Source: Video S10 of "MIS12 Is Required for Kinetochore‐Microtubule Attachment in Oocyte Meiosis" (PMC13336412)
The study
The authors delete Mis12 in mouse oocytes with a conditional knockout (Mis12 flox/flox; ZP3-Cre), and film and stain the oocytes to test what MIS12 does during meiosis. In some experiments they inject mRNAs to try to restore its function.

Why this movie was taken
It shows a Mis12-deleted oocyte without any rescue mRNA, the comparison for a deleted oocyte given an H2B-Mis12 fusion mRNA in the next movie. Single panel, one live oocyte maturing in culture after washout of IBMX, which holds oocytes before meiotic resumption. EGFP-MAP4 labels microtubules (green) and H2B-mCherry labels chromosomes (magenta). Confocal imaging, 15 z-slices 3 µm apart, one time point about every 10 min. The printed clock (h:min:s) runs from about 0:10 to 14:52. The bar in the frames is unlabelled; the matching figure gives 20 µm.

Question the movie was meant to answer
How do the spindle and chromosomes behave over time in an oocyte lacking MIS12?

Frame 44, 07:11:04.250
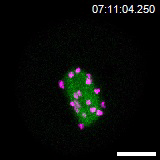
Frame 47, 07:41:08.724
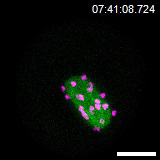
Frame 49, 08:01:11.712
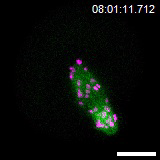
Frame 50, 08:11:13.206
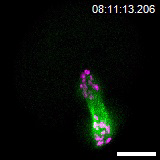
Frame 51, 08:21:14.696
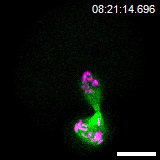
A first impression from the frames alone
Scattered bivalents enter anaphase I early and clear the midzone within about ten minutes. Frames: bivalents lie along the whole spindle at 7:41. By 8:01 smaller, more numerous bodies form two loose groups, and by 8:11 a gap of about 8-9 µm separates them. No plate came first, and anaphase precedes the compared control's (about 10:31). Knowledge: unattached kinetochores normally delay APC/C, and NDC80-deleted oocytes show checkpoint defects (PMC7253481). Inference: MIS12 loss weakens the checkpoint, while lateral motors or midzone expansion separate chromosomes without end-on grip. This clearing contrasts with hours of undirected movement beforehand, so something that changes at anaphase onset, such as CDK1 loss or cohesin cleavage, may switch transport to poleward.

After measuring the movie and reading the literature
Scattered chromosomes still part quickly at early anaphase
In three of three filmed mouse eggs lacking the kinetochore protein MIS12, chromosomes that never lined up still parted into two groups within ten to twenty minutes, some two to five hours earlier than in two filmed controls; the paper already reports that such eggs divide unaligned and early, and blames a failed checkpoint.

What could not be tested comes first: these movies carry no marker of securin, CDK1, cohesin, motors or attachment, so they cannot show what starts anaphase or what moves chromosomes.

What is seen is clear. In the main oocyte no plate forms. The middle third of the spindle holds 26-52% of the chromatin for over three hours, close to or somewhat above an even spread, then 5% at 8:11. A second measure that ignores the spindle outline gives 48% at 7:51, 24% at 8:01 and 6% at 8:11. The 8:01 value is no lower than some earlier frames, although the gap has opened, so clearing took 10-20 minutes. The spindle lengthened 1.22-fold; uniform stretching would not empty its middle.

It repeats in three of three independent deleted oocytes, cleared by 8:11, about 7:11 and 6:11, against 10:31 and 11:01 in two controls, which clear just as fast but from a plate. S2 is the main oocyte again and does not count.

The cause of early timing is printed in the source: unaligned chromosomes still segregate, polar bodies appear at least 2-3 hours early in 152 deleted against 138 control oocytes, checkpoint proteins fall, and nocodazole fails to hold them. NDC80-deleted oocytes behave similarly. Our five oocytes alone would not settle timing, since another strain's controls extrude at 7.5-9.5 hours after breakdown, and a movie inferred to be the rescue cleared at 8:51.

The mechanical part of the reader's interpretation is unproven. The source finds 87% of deleted bivalents held from one pole after cold treatment, so 'without end-on grip' is not supported, though NUF2 loss argues against strong fibres. Ordinary pulling of released homologues, local pushing and motors all remain.

The switch idea is also softened. Without dividing, later meiosis II spindles of the same oocytes slowly thin in the middle, reaching minima of 5-13%. Speed differs: two-frame falls of 47-48 points at anaphase I in all three, at most 30 in meiosis II. Long meiosis I spindles were uncleared beforehand in two of three; S3's was too short to compare. So an abrupt change at anaphase is seen in three oocytes, and its nature is untested.

The nearest outside work is the DNA-bead study, where kinetochore-free chromatin moves poleward at anaphase by dynein, to one pole. New here is only the measured clearing. No figure image could be opened. One-minute 3D tracking with dynein inhibited would test it.

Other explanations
1. Kinetochore-independent poleward transport switched on at anaphase (dynein, lateral motors). For: DNA beads in mouse eggs move poleward at anaphase only, by dynein (PMC2664963); abrupt clearing in 3 of 3. Against: beads all go to one pole, here both poles receive chromatin (0.43/0.57 at frame 49); most bivalents keep a one-sided fibre. No motor test. About 0.25 as main force.
2. Elongation or midzone pushing alone. For: 31 -> 38 um in one frame. Against: uniform stretch cannot empty a normalised middle third; local pushing is not excluded. About 0.12 alone, likely contributor.
3. Furrow squeezing. Against: S7 frame 38 is cleared (0.06-0.10) in an unpinched barrel spindle. One oocyte shows this clearly. About 0.03.
4. Clearing is not special to anaphase but follows spindle length. For: in undivided MII spindles of the same three oocytes the middle share falls to minima of 0.13, 0.05 and 0.05; below 0.1 in 0 of 31, 3 of 40 and 2 of 52 frames, and falls with length (Spearman -0.87, -0.38, -0.73, frames not independent). Against: two-frame drops at MI anaphase 0.47, 0.47, 0.48, against at most 0.30 in MII. Long uncleared MI spindles exist in main (28-31 um) and S7 (26.7-29.1 um), but S3 never exceeded about 22 um before anaphase, so the length-matched test works in 2 of 3. About 0.12; it weakens 'poleward only at anaphase'.
5. Projection or mask artefact: about 0.02 after the mask-free check.
6. Early timing is ordinary spread between oocytes: a published strain extrudes at 7.5-9.5 h after breakdown, which would cover about 7 h. Only the source's within-study counts answer this; our 3 against 2 alone do not. About 0.05.

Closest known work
Nearest: PMC13336412 (source, opened): same segregation without alignment, same acceleration, same checkpoint cause. Left as new: only the measured 10-20 min clearing and its contrast with MII spindles.
PMC7253481 (opened): Ndc80-deleted mouse oocytes enter aberrant anaphase I with securin loss and checkpoint defects; their MI spindle never becomes stably bipolar.
PMC2664963 (opened): kinetochore-free DNA beads and sperm chromatin move poleward at anaphase, not metaphase, in mouse eggs; meiosis II, artificial chromatin, one pole.
PMC10329006 (opened): worm oocytes lacking KNL-1 misalign yet separate chromosomes, inaccurately; holocentric.
PMC2082075 (opened): less Mad2 speeds mouse meiosis I by 33 min on average.
PMC2765619 (opened): Bub3 loss gives misalignment and nocodazole bypass.
PMC4481507 and PMC5684144 (search result only): lateral-bundle and pushing mechanisms in worm oocytes.

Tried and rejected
Counting 20 bivalents becoming 40 homologues: overlap prevents it. Spindle mask in S5 took bright cytoplasm and was discarded; replaced by the mask-free measure. S2 as a repeat: same oocyte. 'Most clearing done by 8:01': withdrawn after a check. Poleward movement only at anaphase: weakened by MII. 'Without end-on grip': not supported. Furrow squeezing and pure stretching as sole causes: disfavoured. Clearing faster than controls: no, it is similar. Figure viewing: refused twice.

